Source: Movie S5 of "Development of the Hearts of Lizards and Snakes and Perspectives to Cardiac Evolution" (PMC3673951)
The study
The authors follow how the heart chambers grow and change shape in embryos of the corn snake (Pantherophis guttatus) and of lizards, mainly with stained sections and 3D reconstructions, and compare them with other vertebrates.

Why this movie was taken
Beating hearts of corn snake embryos were recorded at 10 and 20 days after egg laying, with emphasis on the systemic inflow to the heart and on chamber contractions. This one shows a 20-day embryo (hatching is at about 60 days; eggs incubated at 29°C), seen ventrally. It is a single-panel colour view with no described stain or reporter; red and pink are presumably mainly blood seen through the tissue. Metal instruments are visible at the edges. Labels in the opening frame mark the sinus venosus (arrow), left atrium, ventricle and mot (myocardial outflow tract); they are absent from the last frame. No treatment, frame interval, recording temperature or scale bar is given.

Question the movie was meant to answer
Which of the labelled parts of the heart change in size or colour during a beat, and how are these changes timed relative to one another?

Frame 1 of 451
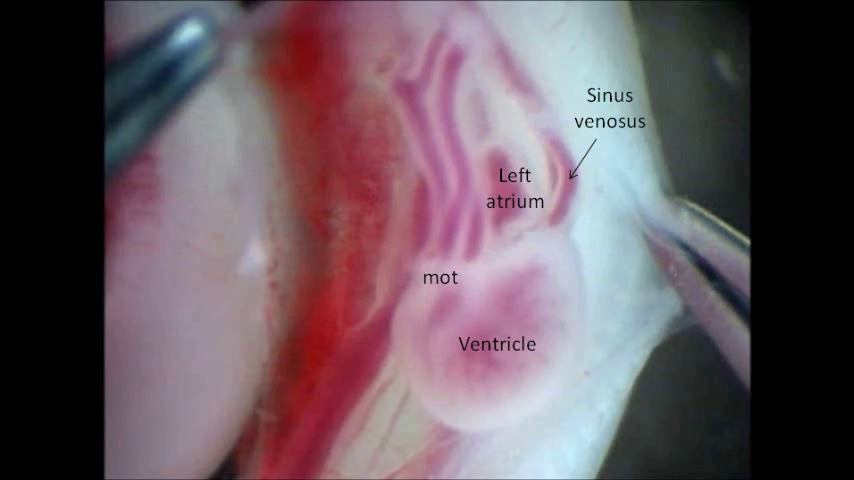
This 20-day corn snake embryo, about a third of the way to hatching, is pumping blood with a heart whose chambers are already distinct. Systemic venous blood collects in the sinus venosus and passes through the right atrium, while the left atrium receives pulmonary venous return; both atria empty into a single, incompletely divided ventricle, which ejects through the myocardial outflow tract into the great arteries. In reptile hearts generally, the pacemaker lies in the sinus venosus region and conduction slows at the atrioventricular canal, so the atria finish filling the ventricle before it contracts. The movie tests whether the sinus venosus itself visibly contracts, and in what order the chambers follow. Because the tissue is unstained and translucent, the blood inside reports filling: a chamber should pale as it empties and redden as it fills.

At this moment the ventricle is rounded and holds blood in its centre, patchy as expected of a trabeculated lumen, inside a broad pale rim that is probably mostly wall. The sinus venosus is a blood-filled crescent beside the left atrium, which holds a smaller pool of blood, and the arteries leaving the outflow tract are well filled. The ventricle is probably at least partly filled, but one frame cannot show whether it is filling or about to eject.

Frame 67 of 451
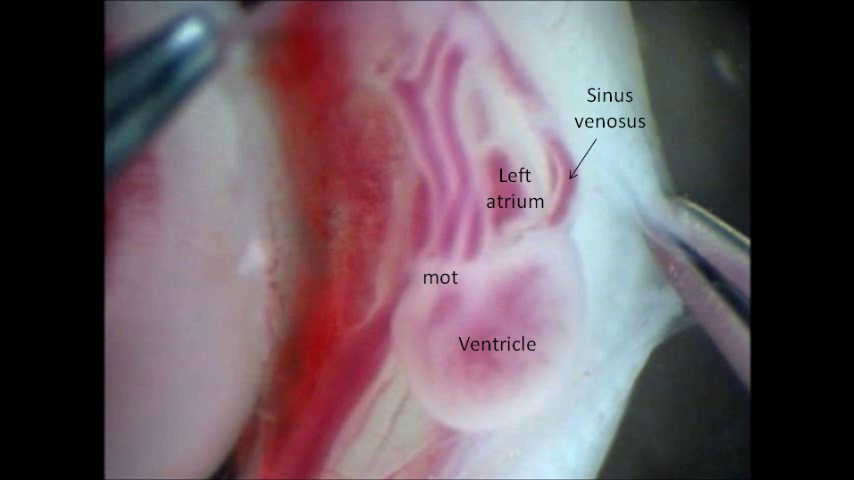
No heartbeat is visible over this interval. The ventricle keeps the same outline and patchy central blood pool, the left atrium and the sinus venosus crescent stay equally full, and the arteries leaving the outflow tract neither swell nor pale. A beating heart would be expected to move blood between these compartments, so one of them should redden as another fades. Because every compartment stays still together while the labels are on, the recording is most likely being held on a single image for orientation. A long pause between beats, for instance in a cooled heart, is possible but less likely, since venous return would probably keep altering the filling of the sinus and atria.

The stillness therefore says nothing about heart rate, or about whether the sinus venosus contracts. It gives a reference state, with blood in all the labelled chambers, against which later emptying can be judged; the phase of the beat remains unknown.

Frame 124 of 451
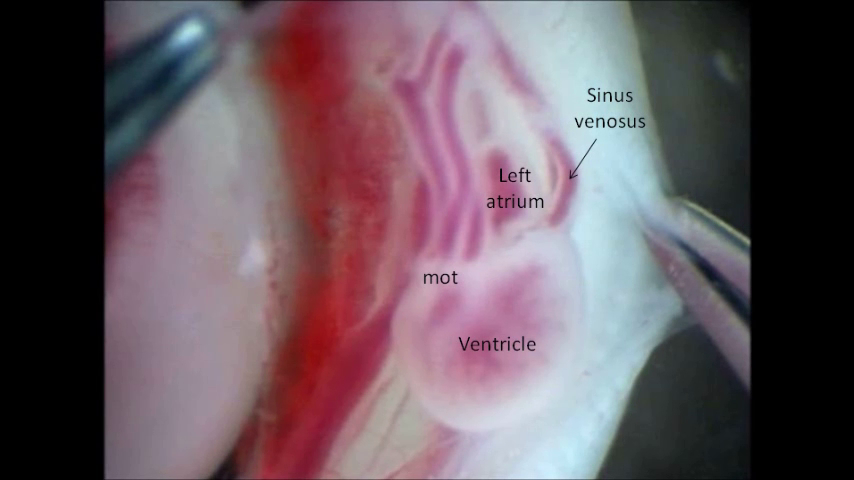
The heart still shows no beat. The sinus venosus, left atrium, ventricle and outflow arteries all keep the blood content and outline they had before, and no chamber fades or reddens at any point in the interval, so no blood can be seen passing from one to the next. Even the sinus venosus, a thin-walled chamber that should keep collecting venous blood during a long diastole, does not swell. This strengthens the earlier reading that the labelled opening is one held image rather than an arrested or very slow heart, although the frames alone cannot fully rule out arrest.

Contraction of the sinus venosus and its timing relative to the atrium and ventricle therefore remain untested. The first informative change will be which compartment pales first once motion begins.

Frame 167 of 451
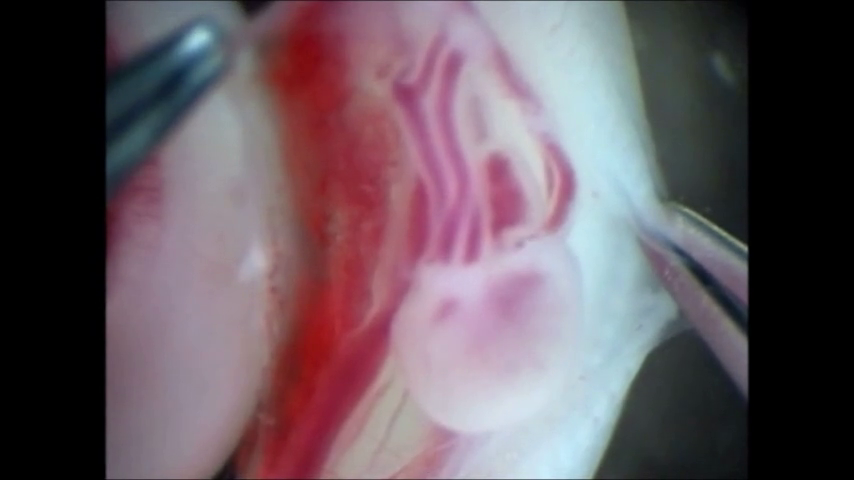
The heart is now beating, and the ventricle is in systole. Once the labels disappear, its central blood pool fades progressively, first toward the apex, until only two patches remain near the base: a small one at the root of the outflow tract and a larger one below the left atrium. The outer contour shrinks little, so the trabeculated wall is probably thickening inward and squeezing blood from the spaces between trabeculae.

The myocardial outflow tract empties along with it. A faint column of blood crosses the tract at first, joining the ventricle to the arteries; it then blanches, leaving a white band between the small patch and the arterial roots by the end. Contraction of the outflow wall is a likely cause, though draining behind an emptying ventricle would look similar. The arteries stay filled but do not visibly widen, so flow into them is inferred.

Meanwhile the left atrium and sinus venosus broaden and redden. Both are refilling from the veins, presumably with the atrioventricular valves or cushions closed. Sinus contraction has not yet been seen.

The onset of motion as the labels vanish supports a held opening image over arrest, and that image shows the ventricle well filled, around the start of ejection.

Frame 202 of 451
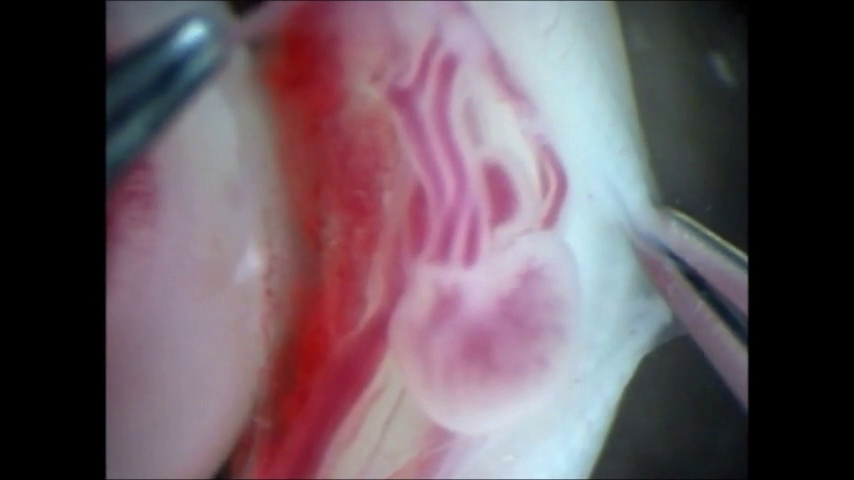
The sinus venosus now appears to contract, and it does so before the atria. While the ventricle is still pale from ejection, the sinus crescent narrows and fades as the left atrium stays full. Over the same few frames the probable right atrium, a blood pool on the other side of the great arteries, broadens and deepens, as expected if the sinus is emptying into it. Active contraction of sinus myocardium is the likeliest cause. Passive drainage is less likely, because the narrowing is a distinct, quick step ahead of atrial emptying; in pythons, a delay between sinus and right atrium lets the sinus contract and aid atrial filling (PMC5532247).

About ten frames later the left atrium shrinks, the probable right atrium narrows with it, and the ventricle reddens quickly from the base toward the apex. The left atrium normally receives pulmonary blood, so its place in this order shows the timing of activation rather than flow from sinus to left atrium.

Little blood enters the body of the ventricle until the atria empty, so atrial contraction probably does much of the filling. The radial streaks suggest blood spreading between trabeculae. The blood patch at the root of the outflow tract behaves differently: it enlarges, and the tract above it becomes less white, while the rest of the ventricle is still pale. The sinus is already reddening again, consistent with renewed venous filling.

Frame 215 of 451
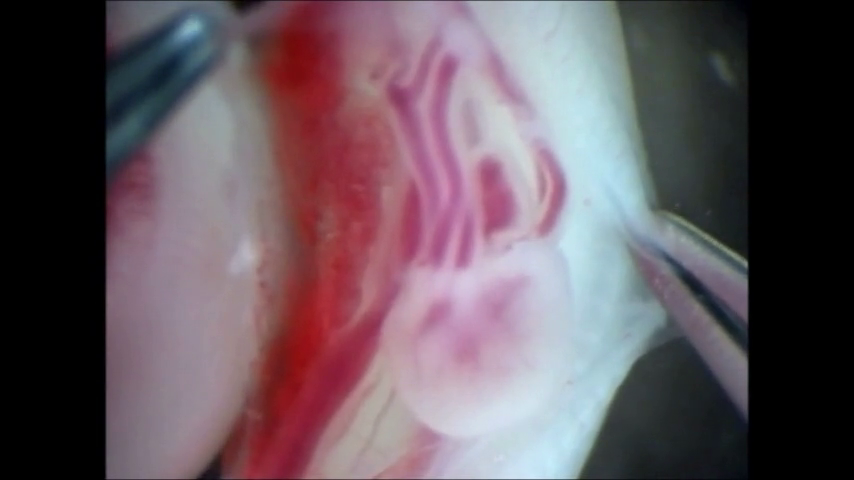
The ventricle passes from the end of filling into its next systole. Its blood pool is densest just after the previous frame, then retreats from the apex and outer margins toward the base, leaving a pale central patch and two remnants at the root of the outflow tract and below the left atrium. This repeats the earlier ejection pattern: contracting trabeculae probably close the spaces between them and push blood toward the outflow tract, while the outer contour barely shrinks.

Near peak filling, a faint column of blood runs through the outflow tract to the arterial roots. It fades as the ventricle empties, perhaps a few frames behind it, so the tract is paling but not yet at its whitest. This is where ejected blood should pass, and the paling suggests that the outflow wall closes as ejection proceeds. The arteries stay filled without clear widening.

The left atrium and sinus crescent widen and redden as the ventricle pales, so both chambers are relaxed and refilling. Closed atrioventricular valves or cushions would explain why blood does not appear to return to the atrium, though venous inflow could mask a small leak.

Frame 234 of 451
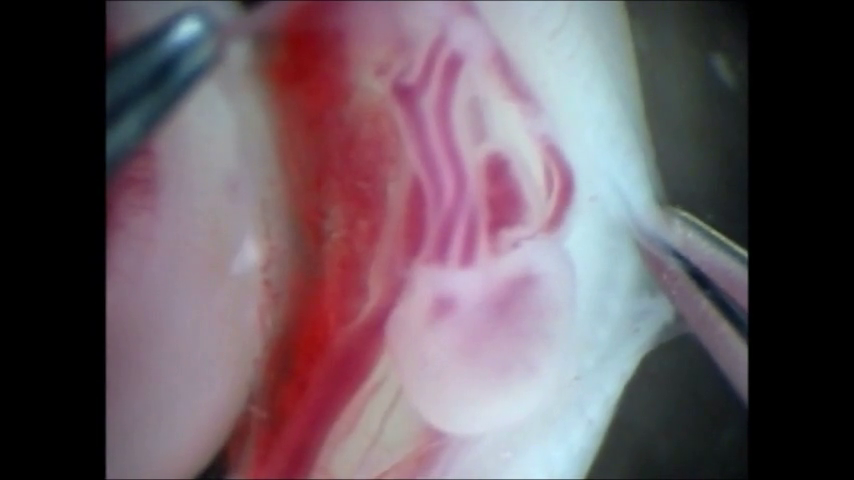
The ventricle finishes emptying and then stays contracted, or nearly so, while the chambers upstream remain full. The central blood patch fades early in the interval, leaving a small remnant at the root of the outflow tract and a larger, diffuse one below the left atrium, and the body of the ventricle then stays evenly pale. Most visible ejection is therefore over quickly. The outer contour again barely shrinks, which fits trabeculae closing their spaces from within.

The outflow tract is at its whitest, and the patch at its root smallest, in the first half of the interval. Both then begin to redden while the ventricular body does not. The tract is probably relaxing and taking blood back in, from the arteries or from the adjoining lumen, before the ventricle fills; the frames cannot show which. The larger remnant may mark the left part of the incompletely divided lumen, the future cavum arteriosum, but an unstained surface view cannot confirm this.

The left atrium and sinus crescent stay broad and dark, with no clear narrowing, so both are probably relaxed and holding returned blood. Full inflow chambers above a pale ventricle recreate the state that preceded the earlier sinus contraction, so this order can now be tested in a second beat.

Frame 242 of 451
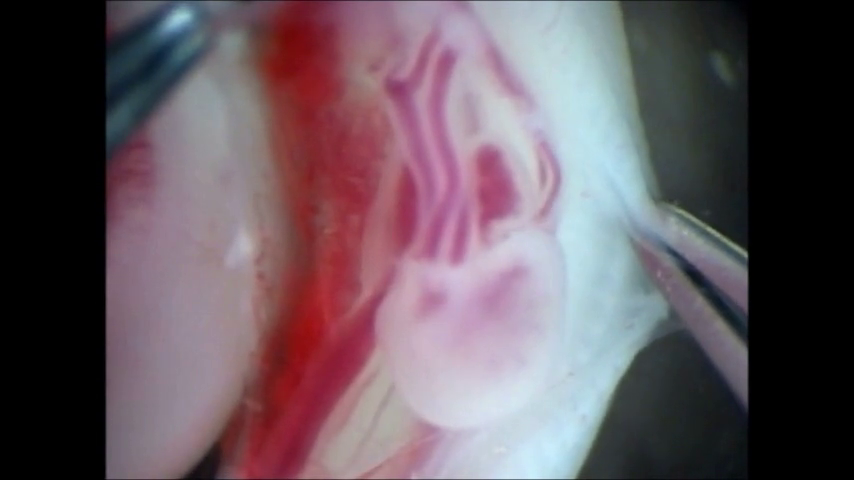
The sinus venosus contracts again ahead of the atrium, so the order seen in the previous beat now repeats. Its crescent stays broad at first, then steadily narrows and loses much of its red content, while the left atrium beside it stays full and the ventricle keeps its pale, late-systolic pattern. Because the sinus empties as a separate step in two beats, an active squeeze by sinus myocardium is now better supported than passive drainage, although pressure and electrical activity are not recorded.

The expelled blood should enter the right atrium. A blood-filled area on the opposite side of the great arteries, probably that chamber, looks slightly broader by the end, but the whole preparation also shifts, so this is only suggestive. No blood yet spreads through the ventricle, so sinus emptying probably primes the atrium rather than filling the ventricle directly. Left atrial emptying should come next.

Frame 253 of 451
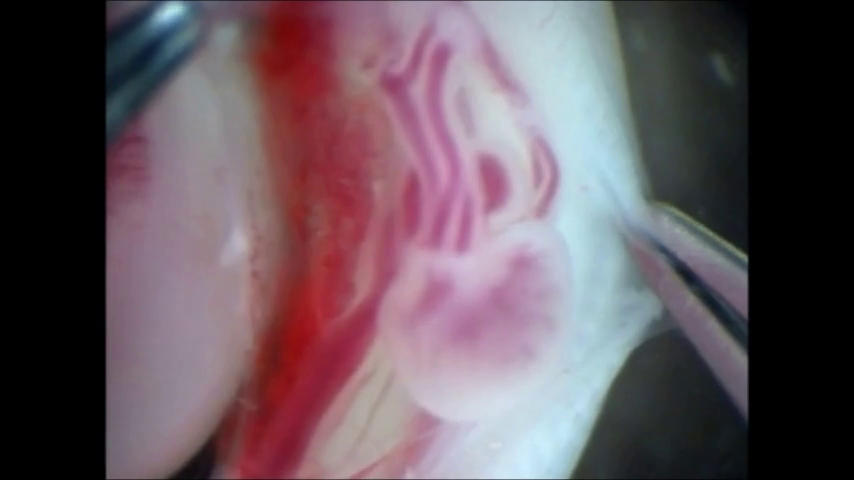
Both atria now contract, completing the sinus-to-atrium sequence in a second beat, and the ventricle starts to refill. The left atrium shortens and narrows from an elongated pool to a small rounded one. Midway, its blood tapers into a narrow tail toward the ventricular base, which then disappears, probably as the last blood there moves toward the atrioventricular canal. The probable right atrium, across the great arteries, narrows over the same period, so the two atria appear to contract roughly together.

The ventricle changes little at first, then reddens quickly as the atria shrink. Its pool deepens below the left atrium and spreads toward the centre, while the patch beside the outflow tract also grows and the apex stays pale. This timing again points to atrial contraction as a main driver of filling, helped by relaxing trabeculae reopening the spaces between them. The sinus crescent stays narrow, perhaps slightly redder by the end, so it may just be starting to refill.

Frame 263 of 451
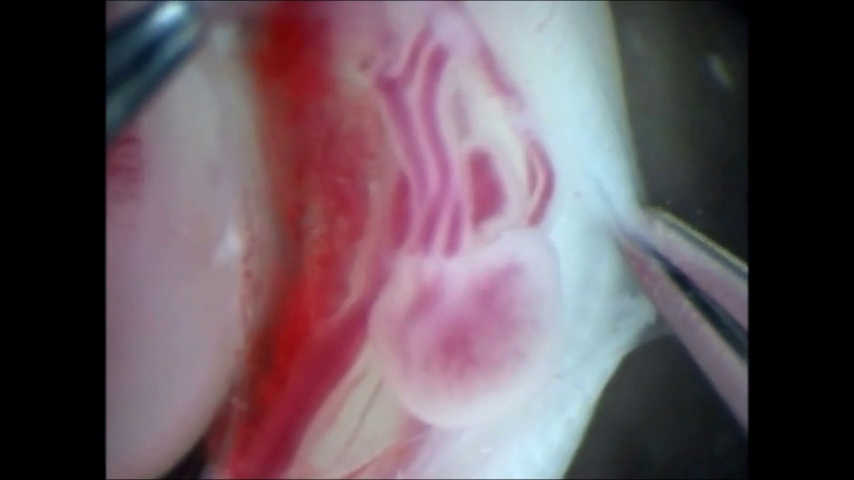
The ventricle reaches the end of filling as the atria begin to relax, so this is the handover from atrial to ventricular contraction. Its blood pool deepens in the centre and reaches slightly further toward the apex, with short streaks at its margin where blood probably fills spaces between trabeculae. More than half of this deepening comes after the left atrium is at its smallest, so the later right atrial emptying, and spreading of blood already inside, probably contribute. By the end a faint column of blood extends from the patch at the outflow root through the tract toward the arteries, but the apical blood has not clearly retreated, so full ejection is not yet visible.

The left atrium, smallest at the start, steadily widens and lengthens, and the probable right atrium also broadens a little. Atrial refilling therefore starts while the ventricle is still reddening, before obvious ejection. Pulmonary venous inflow into a relaxing left atrium is the likeliest source; some backflow cannot be excluded, though the ventricle does not pale as that atrium grows. The sinus crescent thickens and reddens too, recovering roughly half of what it lost, so it also refills during ventricular filling. The short gap between atrial emptying and ventricular ejection fits slow atrioventricular conduction, known in other reptile hearts but not measured here.

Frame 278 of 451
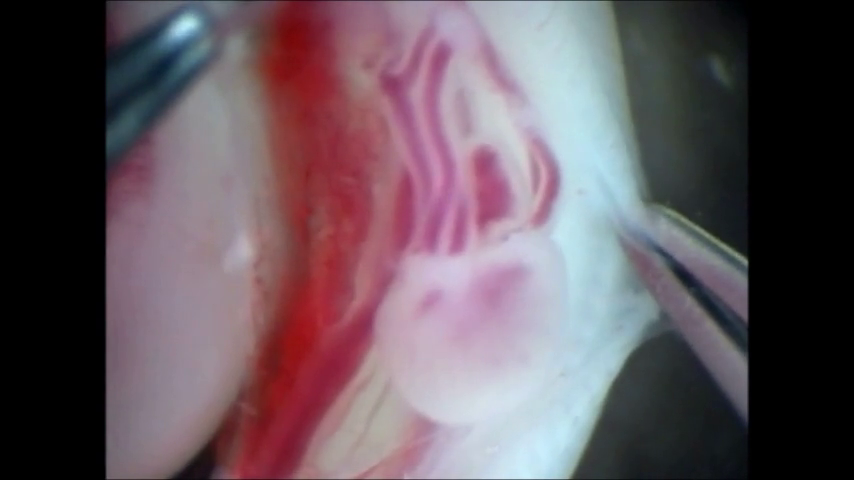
The ventricle now ejects in a third observed systole, resolving the handover seen before. Its blood pool pales first toward the apex and outer margins, and thin streaks between the trabeculae fade as the centre clears. By the end, only the small patch at the outflow root and the larger one below the left atrium remain. The outer contour again shrinks little, so emptying probably comes mainly from trabeculae thickening and closing the spaces between them.

The outflow tract loses its blood during the same ejection. The faint column that crossed it early in the interval thins and disappears about as the ventricular body clears or slightly later, leaving a white tract over a shrunken patch by the last frame. Repeated in three systoles, this makes closure of the tract a regular part of the beat, probably by contraction of its own muscle. The arteries stay filled without clear widening.

The left atrium, already enlarging before ejection, keeps broadening while the ventricle pales. The sinus crescent continues the widening it had begun during ventricular filling and is full by the end. The last end of filling came about 55 frames earlier, which suggests a fairly steady rhythm, although without a frame interval it cannot be turned into a heart rate.

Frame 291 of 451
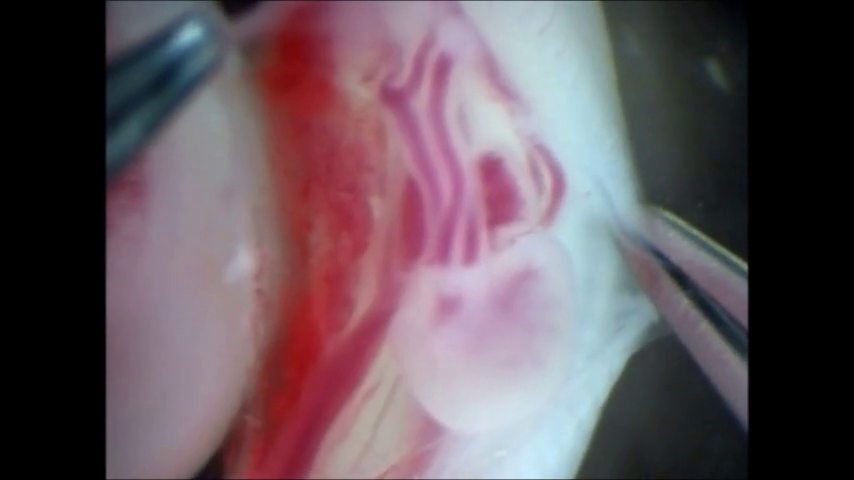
The ventricle holds its contracted state late in systole while the chambers upstream stay filled, repeating the pause seen in the previous beat. Its larger blood remnant, below the left atrium, pales slightly and becomes more diffuse, so most ejection was already over. The trabeculae probably squeeze out little more, or simply remain shortened. The blood left near the base suggests that emptying is incomplete, although light scattered by the wall prevents any estimate of volume.

The patch at the root of the outflow tract does the opposite: it enlarges and darkens, and the tract above it loses some of its whiteness, while the ventricular body stays pale. As in the previous pause, the outflow end probably relaxes and refills ahead of the ventricle, from blood near the base or a little return from the arteries.

The left atrium stays broad and dark, and the probable right atrium becomes fuller, consistent with continued venous return. The sinus crescent stays filled for most of the interval and begins to fade only at the very end, so its next contraction may just be starting. No blood spreads toward the ventricular apex, which argues that substantial passive filling has not started.

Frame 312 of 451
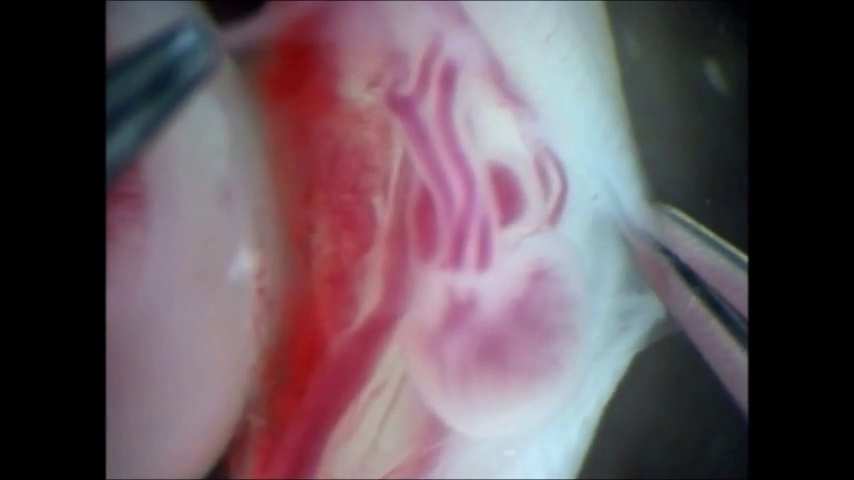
The third full sequence unfolds as predicted: sinus venosus, then atria, then ventricular filling. The sinus crescent narrows and fades first, while the left atrium is still large and the ventricle pale. As it does, the probable right atrium swells to its broadest, good support for sinus blood being pushed into it. About ten frames later the left atrium shrinks to a small rounded pool, again with a brief tail of blood toward the ventricular base, and the probable right atrium narrows slightly after it. Three separate sinus emptyings ahead of the atria make regular sinus contraction the best explanation, although its electrical activation is not measured.

The ventricle stays pale through the sinus contraction, then reddens rapidly once atrial emptying is under way. Blood deepens in the centre and joins the patch at the outflow root, which enlarges and spreads up into the outflow tract, with streaks reaching toward the still-pale apex. The two remnants therefore probably belong to one connected lumen that contracting trabeculae partly close off in systole, consistent with an incomplete septum. This sequence began about 55 frames after the last, supporting a steady rhythm; ejection has not yet started.

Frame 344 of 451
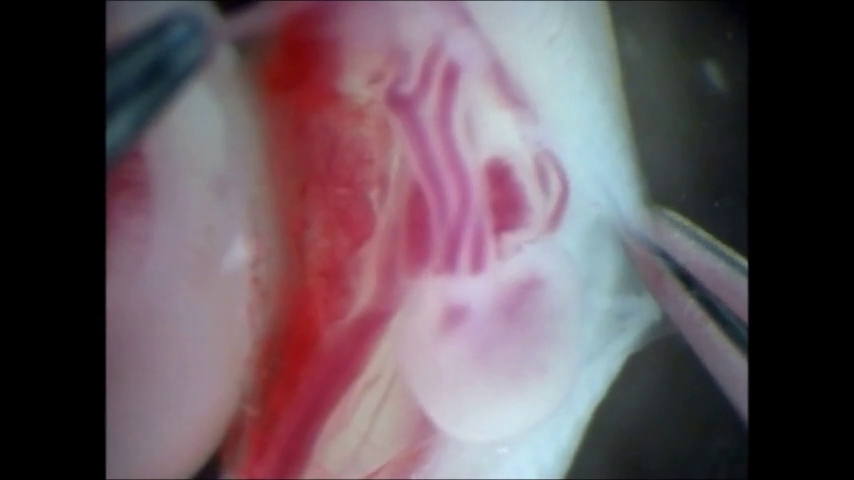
The ventricle finishes filling, ejects in the fourth systole seen here, and then stays contracted. Its blood pool is deepest shortly after the previous frame, with streaks between the trabeculae reaching toward the apex. The streaks and outer margins then pale, and the centre clears last, leaving the familiar remnants at the outflow root and below the left atrium. Emptying is again rapid at first and then nearly stops.

Near peak filling, blood forms a clear short column from the outflow root through the tract to the bases of the arteries. The column fades as the ventricle ejects, and the tract is white, with its root patch smallest, by the time the ventricular body has cleared. Over the last third of the interval that patch grows again while the ventricle stays pale, so the outflow end again refills first. The arteries stay filled without obvious widening.

The left atrium begins to enlarge while the ventricle is still full, then broadens through ejection, and the probable right atrium widens too. Relaxing atria are probably taking in venous blood behind closed atrioventricular valves or cushions. The sinus crescent reddens only modestly, so its refilling is less clear than in the previous beat. Peak filling comes about 55 frames after the last peak, so the rhythm remains fairly steady.

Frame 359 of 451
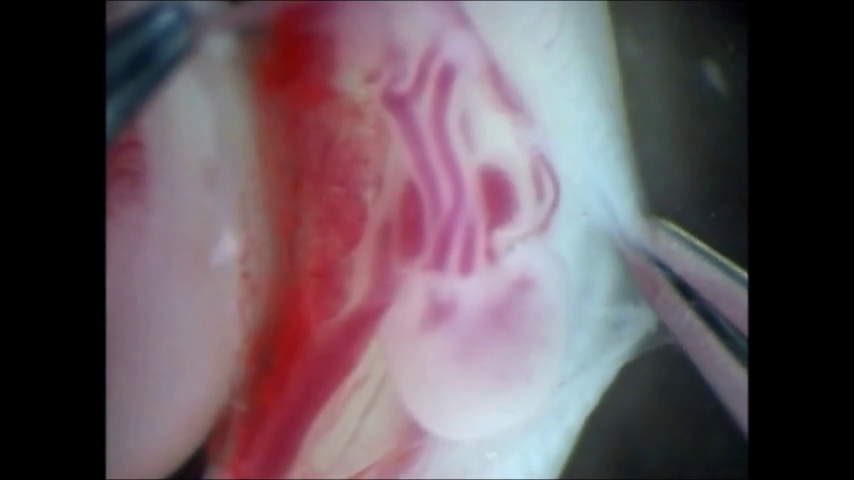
The fourth sequence begins: the sinus venosus empties first, and the left atrium is just starting to follow. The sinus crescent thins and pales while the ventricle keeps its contracted, pale-apex pattern. The left atrium stays large at first, then shortens and rounds up late in the interval, with a small spot of blood appearing between it and the ventricular base, where earlier atrial contractions drew out a brief tail. The probable right atrium has not clearly narrowed, so it may still be receiving blood from the sinus.

The sinus empties here even after its modest refilling, which fits an active squeeze better than drainage of an overfilled chamber. The ventricular remnants barely change, apart from a slight broadening beside the outflow tract, so substantial filling still seems to await atrial contraction. This sinus emptying again comes roughly 55 frames after the last, so the rhythm remains steady.

